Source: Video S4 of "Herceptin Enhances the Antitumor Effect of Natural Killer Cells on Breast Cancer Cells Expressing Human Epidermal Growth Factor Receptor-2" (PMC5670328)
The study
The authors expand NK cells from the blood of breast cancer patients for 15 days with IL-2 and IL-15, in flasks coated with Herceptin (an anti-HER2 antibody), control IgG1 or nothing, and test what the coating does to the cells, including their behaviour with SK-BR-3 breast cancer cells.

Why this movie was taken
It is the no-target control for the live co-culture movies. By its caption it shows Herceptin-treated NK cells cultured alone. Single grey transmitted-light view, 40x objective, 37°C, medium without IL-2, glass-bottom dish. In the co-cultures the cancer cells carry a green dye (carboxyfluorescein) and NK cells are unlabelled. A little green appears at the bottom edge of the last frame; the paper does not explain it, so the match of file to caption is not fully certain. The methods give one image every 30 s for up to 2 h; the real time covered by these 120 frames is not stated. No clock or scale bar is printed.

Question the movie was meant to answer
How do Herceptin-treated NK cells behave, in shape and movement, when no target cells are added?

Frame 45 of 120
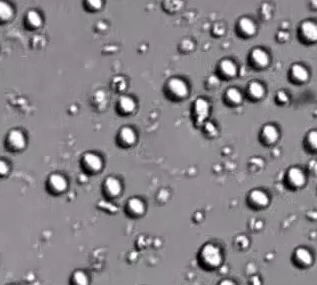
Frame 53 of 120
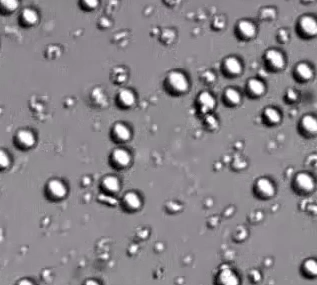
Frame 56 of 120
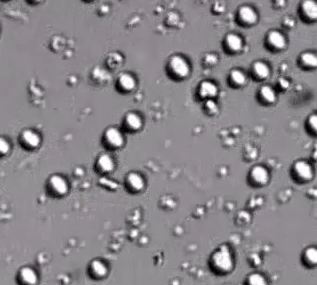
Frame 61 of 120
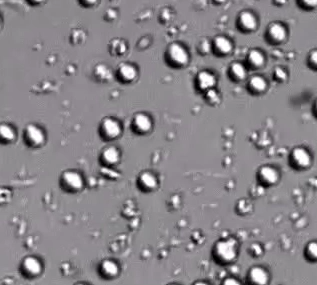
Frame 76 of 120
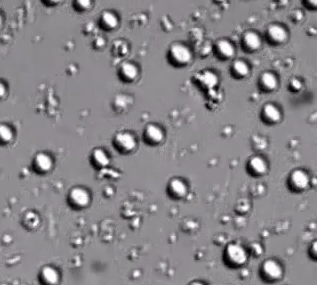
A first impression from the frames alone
A small body is lost into a presumed NK cell, and a bead-like lobe keeps returning where it vanished. Seen: the nearer of two attached bodies is separate at frames 37-41, becomes a stub within the cell's outline at frames 45-53, and cannot be picked out at frame 56. Later a bright bead or lobe returns at the same junction (about frames 79-94, 99, 116, 120), yet only a thin strand spans the gap when the cell swings away (frames 103-106). Inference: the recurring lobe may be the missing body, wrapped in membrane and carried by the cell, so full digestion or loss is not required. Engulfment, fusion, a wrapped bead and an ordinary junction bleb all remain possible. Uptake of a body by an NK cell would be unexpected, because lymphocytes are not professional phagocytes.

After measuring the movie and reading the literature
A speck merges with a presumed immune cell
In a movie of NK cells without cancer targets, one particle stops being separately visible when one irregular cell moves onto it, and a lobe that comes and goes there afterwards is less constant than the particle was, so neither swallowing nor carrying of the particle is shown.

The test that would decide this, whether the bead lies under, around or inside the cell, cannot be run on one compressed transmitted-light plane. What follows concerns one event in one cell.

An irregular, shape-changing cell hovers beside two small bodies, one anchored and one bead nearer the cell. The first reader saw the bead lost into the cell and suggested that a lobe returning at the junction is the same body, wrapped and carried.

The loss is real. In 27 of 27 frames (15-41) the bead is a crisp object with nearly constant peak and prominence. It dims over frames 42-44 as the cell edge reaches it and is confluent with the cell from 45. The anchored body beside it does not dim, so focus and exposure are not the cause. Figure 3A's control panels match this film, with '120 min' near frame 112, so a frame is about a minute.

The return is weaker. A separable lobe is found in 19 of 23 frames at 79-101 but only 3 of 22 at 57-78 and 8 of 19 at 102-120. None of 39 measured lobes reaches the bead's lowest prominence or smallest area. None is at the site in 70-77, and only a tapering strand is left in 102-105 and 118-119. By eye, the same cell made lobes before the loss while the bead was outside it; this was not measured.

Other results point the other way. Of the 19 lobes at 79-101, 13 lie within 4 px of the bead's old place, and 7 of 39 are as bright as the bead. No bead is exposed when the cell swings away, and none is seen leaving. A bead overlapped by a refractile cell would lose contrast anyway.

I favour a cell covering or sticking to a bead and making ordinary protrusions at a lasting contact (about 55%), with wrapping or uptake at about 25%. Nothing marks this cell as NK. The other three movies were only sampled by eye, with no clear repeat in 3 of 3, which is not evidence of absence.

The paper says only that NK cells alone changed little; no uptake passage was found in the parts read. Entry of a bacterium into NK92 cells is documented by electron microscopy (PMC2726936), and strands from NK cells to targets are described (PMC3480409). One ambiguous event adds little, so interest is low.

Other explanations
(1) Bead wrapped or internalised and carried as the lobe, about 25%. For: 13 of 19 lobes near the old site, 7 of 39 at bead brightness, no bead exposed or seen leaving. Against: 0 of 39 lobes with bead-like prominence or area; lobe absent in 70-77; protrusions before the loss, by eye. (2) Bead lost unseen between frames about a minute apart, about 10%. For: other small bodies drift in and out. Against: gradual fading that coincides with contact. (3) Fusion, or retraction of a bleb of the cell, about 5%. For: the bead appeared between cell and anchor in frames 2-3. Against: clear background separated it from the cell in many frames. (4) Digestion or break-up: untestable here, within the remaining 5%. (5) Focus or exposure artefact as sole cause of the loss: rejected, since the neighbouring anchored body is unchanged; saturation and compression still limit the lobe measurements.

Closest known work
Nearest opened: PMC2726936 (passages), Pseudomonas aeruginosa entering NK92 cells, with phagocytic cup and vacuole-like structures by electron microscopy. Same: a particle and an NK-lineage cell. Differs: bacteria, cell line, 8 h, internalisation shown; here it is not. Also opened: PMC3480409 (passages), membrane nanotubes between NK cells and susceptible targets. Same: a thin strand; differs: labelled target cells, no debris uptake. Search hits only, not opened: PMC5459831, gamma-delta T cells as phagocytes; PMC8161413 and PMC10427869, trogocytosis, membrane fragments rather than a whole body; PMC6695441, non-professional phagocytosis by normal tissue cells. Left as new: at most one unmarked cell apparently covering one debris body, without proof of uptake.

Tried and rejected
An automatic nearest-peak tracker drifted onto neighbouring cells; discarded. The outline-area test for growth of the cell after the loss failed because neighbours merged into the mask (about 850 to 2358 px); inconclusive, not evidence either way. Hand-checked peaks, anchor-registered crops and peak prominence were used instead. Lobe positions were hand-picked, so averages omit frames with no separable lobe. Prominence was not measured on the cell's lobes before the loss, so that control is visual only. Anchor positions at 103-120 may err by a few px.

